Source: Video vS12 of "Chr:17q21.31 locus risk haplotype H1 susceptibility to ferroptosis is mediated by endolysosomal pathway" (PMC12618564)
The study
The authors differentiate human iPSC-derived neural progenitors into neurons by inducible NGN2. The donors are healthy and carry the H1 or H2 haplotype of the chr17q21.31 (MAPT) locus. Mild chronic oxidative stress is produced by culturing progenitors, then neurons, without antioxidants for weeks, and the responses of the haplotypes are compared.

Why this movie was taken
It is one of a set of roughly one-day live/dead recordings of H1 and H2 lines under this treatment. This one shows line qolg (H2 haplotype), 5 weeks without antioxidants, at day 12 of neuronal differentiation. Neurons carry a LIVE/DEAD kit: green is calcein, which labels live cells and their processes; red-orange is the dead-cell nuclear dye. Single panel, spinning-disk confocal; the paper describes tiled fields. 21 frames; the printed clock runs from 0 to 22 h 42 min 19 s, so about 68 min per frame if evenly spaced (methods say every 60 min). Scale bar 100 µm.

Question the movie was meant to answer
Do the live and dead labels and the neuronal processes change over about a day, and if so, when and where in the field?

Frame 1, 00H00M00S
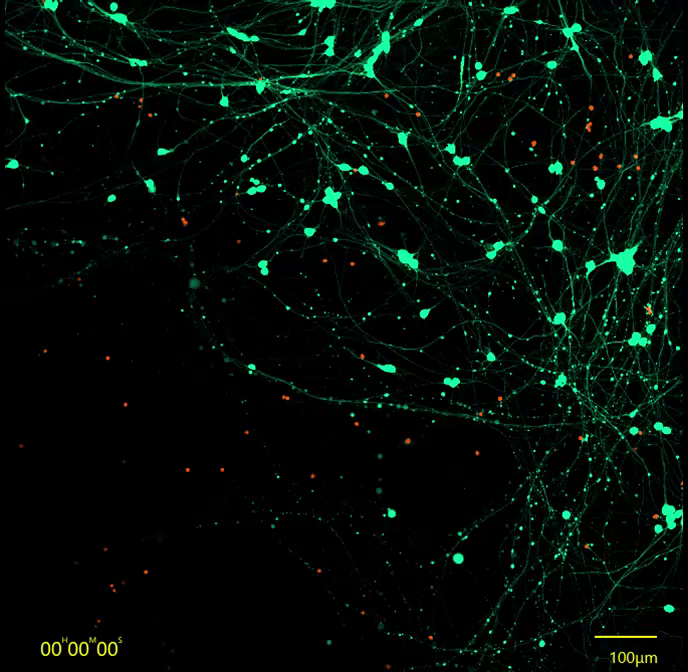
These are young human neurons, which NGN2 has driven out of the progenitor state. By day 12, they have sent out long neurites that bundle into shared tracts, and some somata sit in small clumps. Microtubules, stabilised in part by tau, the product of MAPT, support these processes and carry mitochondria and cargo along them. Neurons respire heavily, so without antioxidants their own peroxide scavenging must cope with the oxidant load. The movie asks whether H2 neurons keep their membranes and neurites intact for a day after five weeks of this mild stress.

Calcein reports esterase activity and a membrane tight enough to hold the product; the dead-cell dye reaches DNA only once the membrane has failed.

The culture starts alive but already damaged. Most somata in the dense network retain calcein strongly, and continuous tracts still link them. Small, compact dead nuclei lie among them, so some cells died before recording began. Many neurites carry beads, which could be ordinary varicosities or swellings where transport and the cytoskeleton are failing. The sparse area beside the network holds scattered dead nuclei, and its margin has faint, broken rows of beads. Neurons probably degenerated there, although uneven plating could also have left it thinly populated.

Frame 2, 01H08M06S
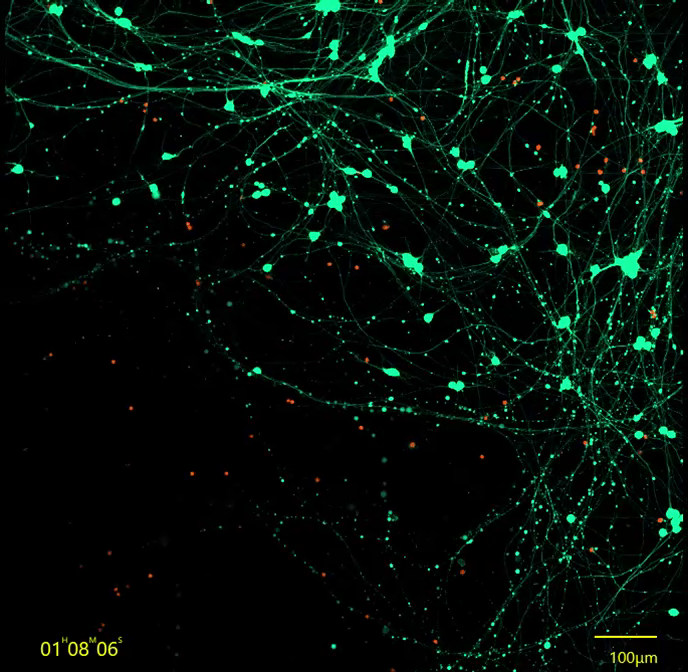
Individual neurons are now losing membrane integrity while their neighbours survive, so death is active and cell by cell. Five cells fail in this one interval, and four gain the dye. In the sparse area, a rounded, calcein-filled cell with no obvious neurites has become a faint ghost beside a dye-positive nucleus. At the network margin, a soma that was already dim has given way to a dead nucleus, which fits calcein leakage or failing esterase activity before the dye enters. One of two touching somata at the inner margin, and another close beside a tract-crossing soma in the dense network, also take up the dye while their partners stay bright. A fifth, smaller cell in the sparse area breaks up into calcein-filled beads with no stained nucleus yet.

For the three bright cells that stained, the switch took less than one 68-minute interval, so the final permeabilisation is quick even though the stress lasted weeks. That could be lytic death, perhaps driven by lipid peroxidation, or the late stage of apoptosis; these dyes cannot tell them apart.

The main tracts remain continuous, but more beads stand out along neurites across the field. Calcein also brightens between the beads in the dense network, so continued dye loading may account for part of that. Losses cluster around the sparse area, which supports earlier degeneration there, but the death inside the dense network shows that risk is not confined to the edge.

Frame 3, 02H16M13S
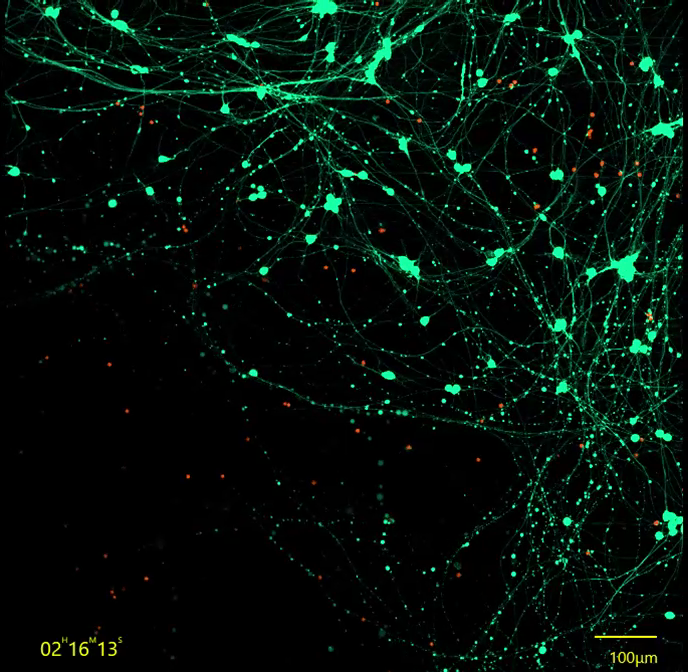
Neurites are beading up across the culture while most cell bodies hold. Along the inner margin and in the lower network, about a quarter of the bright beads lie where none was visible at the start, and the inner-margin shafts between them are no longer brightening. Calcein is therefore gathering into separate swellings, as expected when transport stalls or the cytoskeleton gives way. The dense network gains beads too, but its shafts also brighten, so continued dye loading may add to the effect there. The beads keep their calcein and so are still sealed; ordinary varicosities remain possible for some.

Cell bodies still fail one at a time. Near the margin, a pear-shaped body proves to be two touching lobes, probably two cells: the lower one loses its calcein within this interval, while the upper stays bright and keeps its process toward the main tract. No dead nucleus is clear in its place yet. In the sparse area, a small bright body also fades sharply without an obvious dead nucleus; it may be a leaking neurite fragment.

The dead nuclei in the dense part keep their places beside living neurons, with no clear new one. The previous burst of losses therefore did not spread promptly to neighbours, which fits each cell reaching its own limit better than a rapid wave of toxicity. Long tracts stay continuous.

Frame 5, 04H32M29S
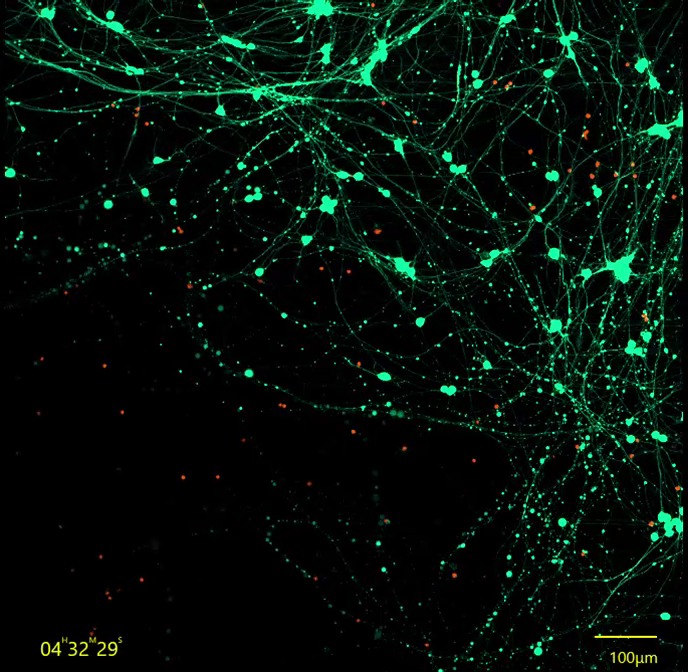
Neurites are breaking down faster than somata are dying. Calcein in the shafts between beads drops by about a quarter along the inner margin and a sixth in the lower network, leaving separated, coarser rounded bodies, while shafts in the dense network barely change. That contrast argues for fragmentation rather than a simple focus shift of the whole field. At the margin, the tapered end of one neurite has rounded up into a bright, nearly soma-sized ball. Some margin bodies have enlarged and dimmed, and a few of the faintest in the sparse area have vanished. This fits swelling, then pinching off, then calcein leakage. Local ATP shortage, calcium entry and calpain cutting of the cytoskeleton could drive it, but none is measured here.

Most somata and the thick tracts persist. One dead nucleus appears at 03H24M20S in the sparse area, where the small cell that broke into beads had lost its calcein by 01H08M06S. The dye can therefore trail calcein loss by about two hours, and an unstained loss is not proof that the cell detached.

One soma at a tract crossing in the dense network kept its size through the first half of the interval, then shrank to about half its area without a clear dye-positive nucleus. It may be contracting, or one of two joined parts may have lost calcein. Beside an old dead nucleus, one of two calcein-filled remnants disappears while the other persists, so remnants can fail independently.

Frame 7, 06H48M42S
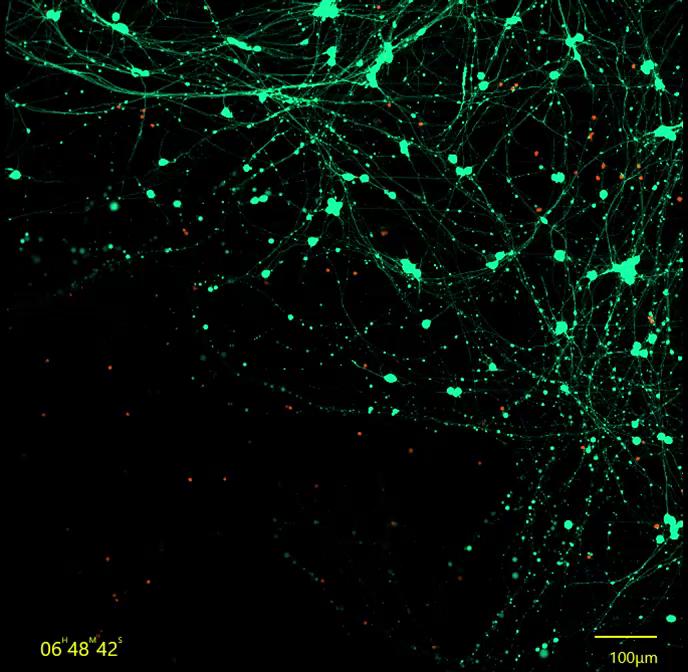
Margin neurons are now failing as whole cells, after their neurites, and the sequence is visible. A rounded soma on the curved inner margin was sharp and calcein-bright at first, took on a soft halo, then vanished within the next 68-minute interval. Its margin tract broke into faint, separate beads over the same period. A second rounded soma, further along the margin, now shows that halo and has dimmed, so it may be next. Swelling as ion pumps run short of ATP, followed by calcein leakage, would explain this, but rounding up and lifting out of focus would look similar. No clear dead nucleus marks the lost cell: it may have detached, or its DNA has not yet stained.

Beaded neurites in the lower network also lost signal, and most of the few calcein bodies left in the sparse area disappeared. The dense network and thick tracts held, with no clear new dead nuclei, so degeneration remains concentrated at the poorly connected edge. Denser contacts may protect neurons there, though this is unproven.

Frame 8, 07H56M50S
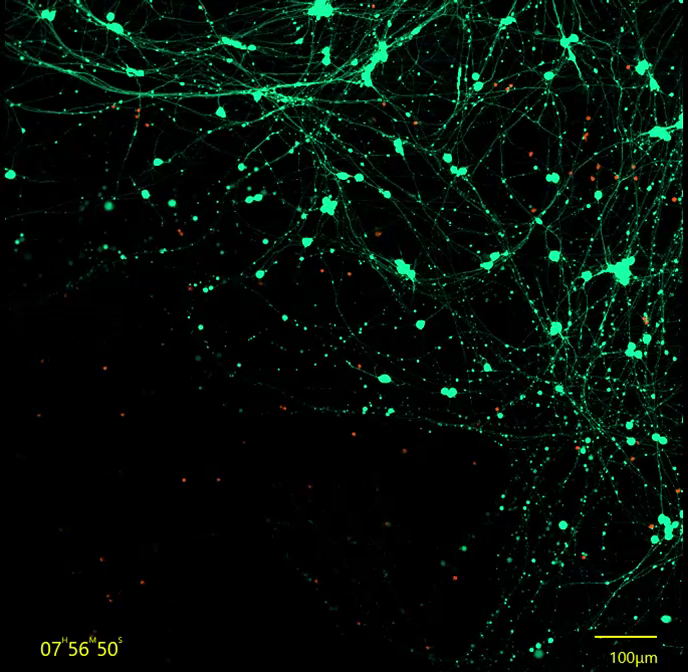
The margin neurons are still failing, but more slowly than the last loss suggested. The haloed soma I marked as possibly next still holds some calcein, so this swollen or lifted state can last more than one interval. A rounded body nearby, the one that formed earlier from the tapered end of a neurite, begins to soften slightly. It looks like a soma now, but its origin makes it a swollen neurite ending or a cell that has drawn its process in. Around them and at the lower edge, several already faint bodies dim further or disappear, including remnants in the sparse area. They are probably leaking calcein or running out of esterase activity, although defocus could add to the dimming.

The dense network keeps its somata, clumps and linking tracts. The whole field shifts together, so this is drift rather than migration. The dead nuclei there are the same ones, with no clear additions, and they have been growing fainter, so the dye channel is losing some sensitivity. Beaded neurites persist beside bright somata, so these cells are still sealed. Loss remains a gradual retreat at the edge, with calcein fading without matching dye uptake.

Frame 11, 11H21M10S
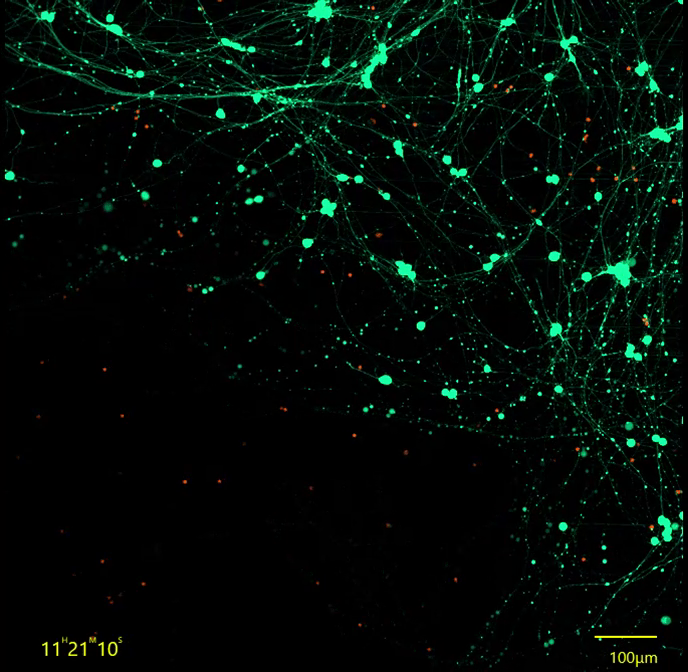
Failure has returned to the dense network, which had lost a cell in the first hour, so close contact with neighbours does not fully protect a neuron. In the upper network, one of two joined somata loses its calcein within a single 68-minute interval, by 09H04M55S, leaving only a faint ghost while its partner stays bright. In a large, well-connected clump, one lobe, probably a single soma, stayed bright at first, then dimmed and has not recovered, while the joined somata keep their calcein. Both losses weaken the idea that dense contacts are protective and again fit each neuron reaching its own limit.

At the margin, the rounded body that formed from a neurite end softens, dims and then vanishes, overtaking the haloed soma, which persists but is fainter. The halo therefore does not time death reliably.

The beaded neurites of the lower network thin out sharply, most obviously late in the interval; small bodies along the inner margin disappear and two lower somata turn soft and dim. These neurites are probably rupturing or detaching after fragmenting, though defocus could contribute. The losses have no clear new dead nuclei beside them. Thick tracts and most network somata persist.

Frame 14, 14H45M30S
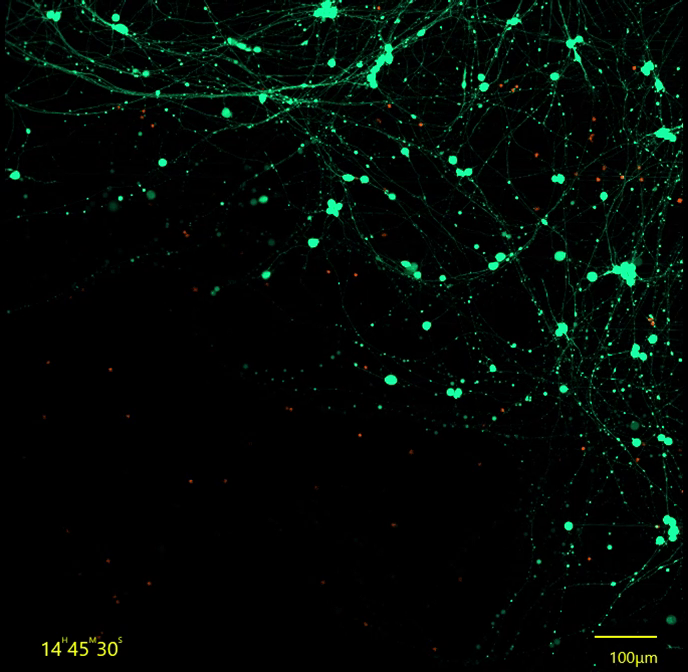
Failure in the connected network has now gone beyond single somata: a multi-cell clump at the end of the curved tract partly collapses. It holds calcein for the first 68 minutes, then its middle turns soft and dim between compact, bright remnants, and it fades further. As the clump fails, a small bead on the adjoining tract swells in place into a bright, rounded body about 12 µm across. Growth from a bead points to a swollen neurite segment rather than a displaced cell. Loss of several joined cells close together suggests local coupling, perhaps through shared neurite damage or leaked contents, though similar vulnerability would also explain it.

Elsewhere, losses still look individual and come at different speeds. At the upper margin, a previously sharp soma dims, and one of a touching pair fades while its partner stays bright. A small round soma nearby instead keeps its calcein until 13H37M23S and is gone one interval later. Near the inner margin, a soma keeps its calcein but loses its visible process, again with the neurite failing before the cell body.

No clear new dead nuclei mark these losses, so dye counts may miss leaking or detaching neurons. Thick tracts and most network somata persist.

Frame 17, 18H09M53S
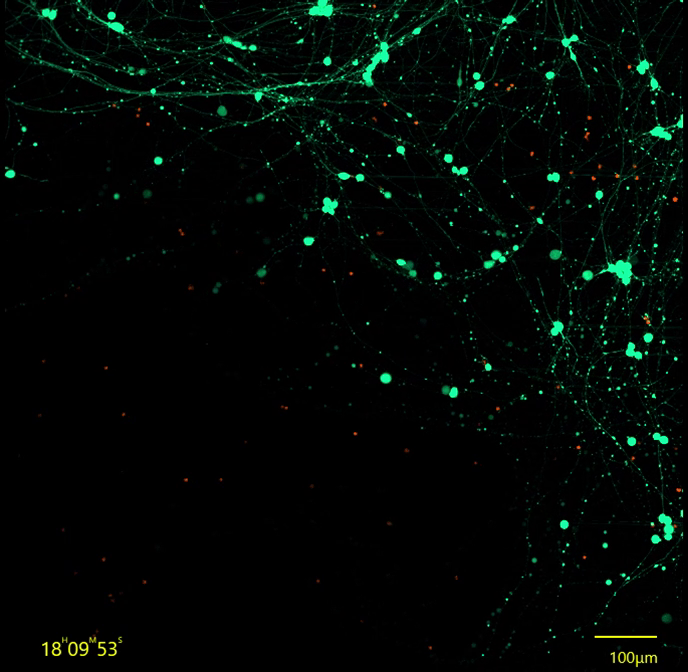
Failure is spreading along the curved tract, where its thread breaks up into swollen bodies. The body that grew from a bead beside the collapsed clump reaches the size of a soma, about 14 µm, and keeps its calcein; others swell farther along. Trapped cargo or osmotic swelling would explain such sealed enlargements.

Cell bodies lose calcein at two tempos. An isolated soma above the tract softens and dims over the whole interval, suggesting slow leakage, falling esterase activity or lifting from focus. In contrast, a round soma inside the margin stays bright for over two hours, then vanishes within 68 minutes without a dye-positive nucleus so far, which fits rupture or detachment. At the lower margin, one of a touching pair fades while its partner stays bright.

The dye still reports new deaths, sometimes late. At the tract crossing, the soma that had shrunk ten hours earlier lost its calcein abruptly by 15H53M39S, and a dead nucleus is clear in its place by 18H09M53S. This cell shrank, held its calcein for hours, ruptured and only then stained strongly. Two other dead nuclei appear beside cells that are still bright, one against a network soma and one at the edge of the large lower clump. Fine beaded neurites in the lower network thin further late on, while the thick upper tracts persist.

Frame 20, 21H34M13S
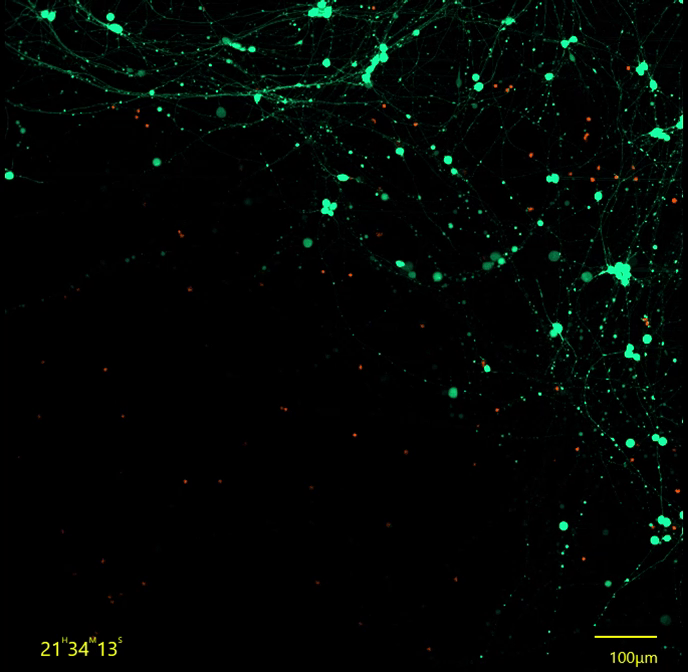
Degeneration continues along the inner margin and curved tract, by both slow dimming and abrupt loss. The swollen body beside the collapsed clump softens and dims after keeping its calcein for hours, so the sealed stage looks temporary. In injured sympathetic axons, such swellings eventually rupture and release their contents (PMC7508847). Several rounded somata, including one touching the large network clump, also fade gradually, which fits leakage or falling esterase activity, though lifting out of focus could contribute. A large solitary soma inside the old margin instead disappears within 68 minutes while still bright, leaving no dye-positive nucleus, probably through detachment or rupture.

Neurites inside the network fragment further: threads give way to coarse, separate beads, and an upper soma loses its descending process while staying bright. Touching neurons still fail singly: one of a pair in the upper network vanishes while its partner survives, and the large lower clump loses cells from its middle.

One dead nucleus becomes clear at the inner margin, in the place of the round soma that was bright until 17H01M45S and had lost its calcein by 18H09M53S. The nucleus had therefore stayed behind, which favours rupture over detachment there, and strong staining came roughly three hours after calcein loss. The thick upper tracts persist.

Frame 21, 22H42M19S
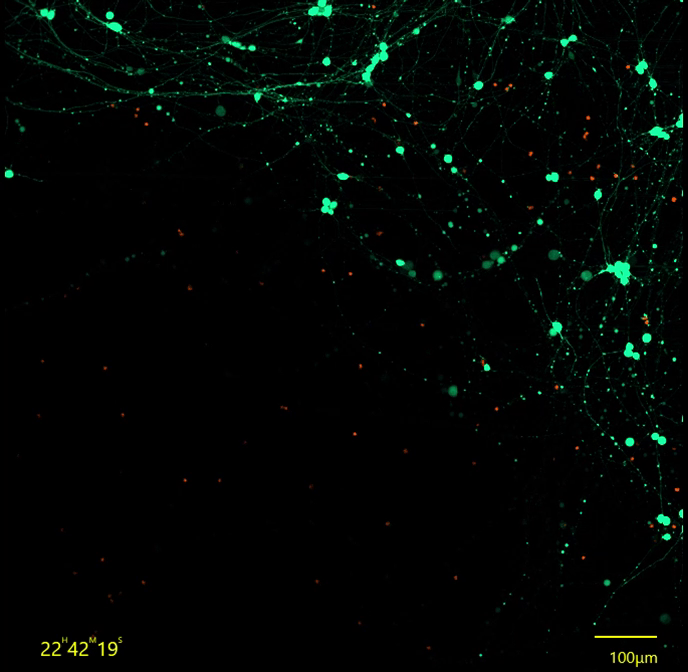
In this last interval, several rounded somata that held calcein 68 minutes ago are gone, and they had not all been healthy. Those at the upper sparse edge and the inner margin had been dimming for hours before they vanished. One of a touching pair in the upper network, one in the cluster at the lower edge and an isolated lower soma instead went straight from full brightness. The isolated soma leaves a faint ghost with a hint of dye, and the cluster cell also has a hint of dye in its place, which favours membrane rupture there. A small dead nucleus is now visible where one of another upper touching pair lost its calcein by 20H26M06S. The remaining losses have no clear nucleus, so those cells may have detached or not yet stained.

Most swollen, dim somata along the curved tract outlast the brighter cells, with one fading further. Slow dimming is therefore not required before rupture, but some dim cells end in abrupt loss, so it can be a stage on the same path.

Thick upper tracts and large clumps survive the day, while margin and lower-network neurites have fragmented. Calcein loss far exceeds dye gain. This recording alone cannot separate oxidative stress from imaging damage, or show an H2-specific effect.

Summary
NGN2-driven neurons depend on sealed membranes and intact microtubule-filled neurites. After five weeks without antioxidants, this culture starts mostly alive, with linked tracts, many beaded neurites and some dead nuclei. Within the first 68 minutes, five single cells fail, one of them inside the dense network, and four gain the dye. By 2.3 h, beads have multiplied along neurites, most convincingly at the inner margin and in the lower network; by 4.5 h, calcein between those beads is falling while most somata stay bright. From about 6 to 8 h, margin somata swell or lift, dim or vanish, and the lower network begins to empty. Between about 8 and 14 h, somata fail singly inside the upper network and a large clump, and then a clump on the curved tract partly collapses. By 18 h the margin network is largely fragmented; by 22.7 h the number of brightly labelled somata has roughly halved, from 69 to 33 by one count. Thick upper tracts thin but persist, as do several large clumps, some as rounded lobes with few visible processes. Cytoskeletal breakdown followed by membrane failure is a likely sequence, but neither mechanism was measured.

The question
Yes: live signal and processes change strongly, while dead label changes little. Total calcein rises for about 4 h, probably partly from continued dye loading, then falls to less than a third of its peak. Neurite beading is visible by 02H16M13S, fragmentation is clear by 04H32M29S at the inner margin and in the lower network, and both are more extensive by 07H56M50S. Calcein-positive somata disappear mainly later, as 18H09M53S and 22H42M19S show, with losses heaviest from the sparse area inward. The thick upper tracts and large clumps hold longest. Most dead nuclei are present from the start. About ten clear ones are added, while existing ones fade, by about a quarter in the dense network and more in the sparse area, so the dye channel under-reports death.

The movie answers when and where clearly for calcein and neurites, but only partly for death. It cannot attribute the change to haplotype, oxidation or imaging. Three other live/dead movies from this series were checked, one H1 line and two more H2 lines, all without antioxidants. All show an early calcein rise and a later fall; dye gain is clear in the H1 line and one H2 line, but not in the other. No antioxidant-supplied live/dead movie is listed. Imaging is a real concern: in other NGN2 neurons imaged live, reactive oxygen was higher in Neurobasal than in a light-protective medium (PMC12465337).

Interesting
1. Strong nuclear staining can trail calcein loss by hours. A margin soma bright at 17H01M45S is gone at 18H09M53S, and its dead nucleus is clear by 21H34M13S; a sparse-area cell and a tract-crossing soma show lags of about two hours. Other cells stained within 68 minutes, and several never stained, so some may have detached. Confidence is high for the lag and low for its cause; a permanent nuclear reporter with frequent z-stacks would separate slow dye entry from detachment.

2. Somata reach calcein loss at two tempos. Some dim over hours, and several of the swollen ones are still present at the end; others vanish from full brightness within 68 minutes. Some dim cells also end in abrupt loss, so these need not be separate routes. Confidence is high for the two tempos and low for mechanism because of focus; test with z-stacks, ATP and calcium sensors, and ferroptosis or caspase inhibitors.

3. Neurite swellings can reach the size of a soma, about 14 µm, and hold calcein for hours before they dim or vanish. One grows from a bead on the curved tract and one from a tapered neurite end. In other axons, swellings retain cytosolic protein and exclude a large tracer until they burst (PMC8612704). Confidence is moderate that these are neurite swellings; a nuclear marker would exclude small cells.

4. Thick tracts outlast fine neurites. Bundling could protect axons, or simply hide losses within a bundle. Confidence is high for the pattern and low for protection; sparse labelling of single axons and local axotomy would test it.

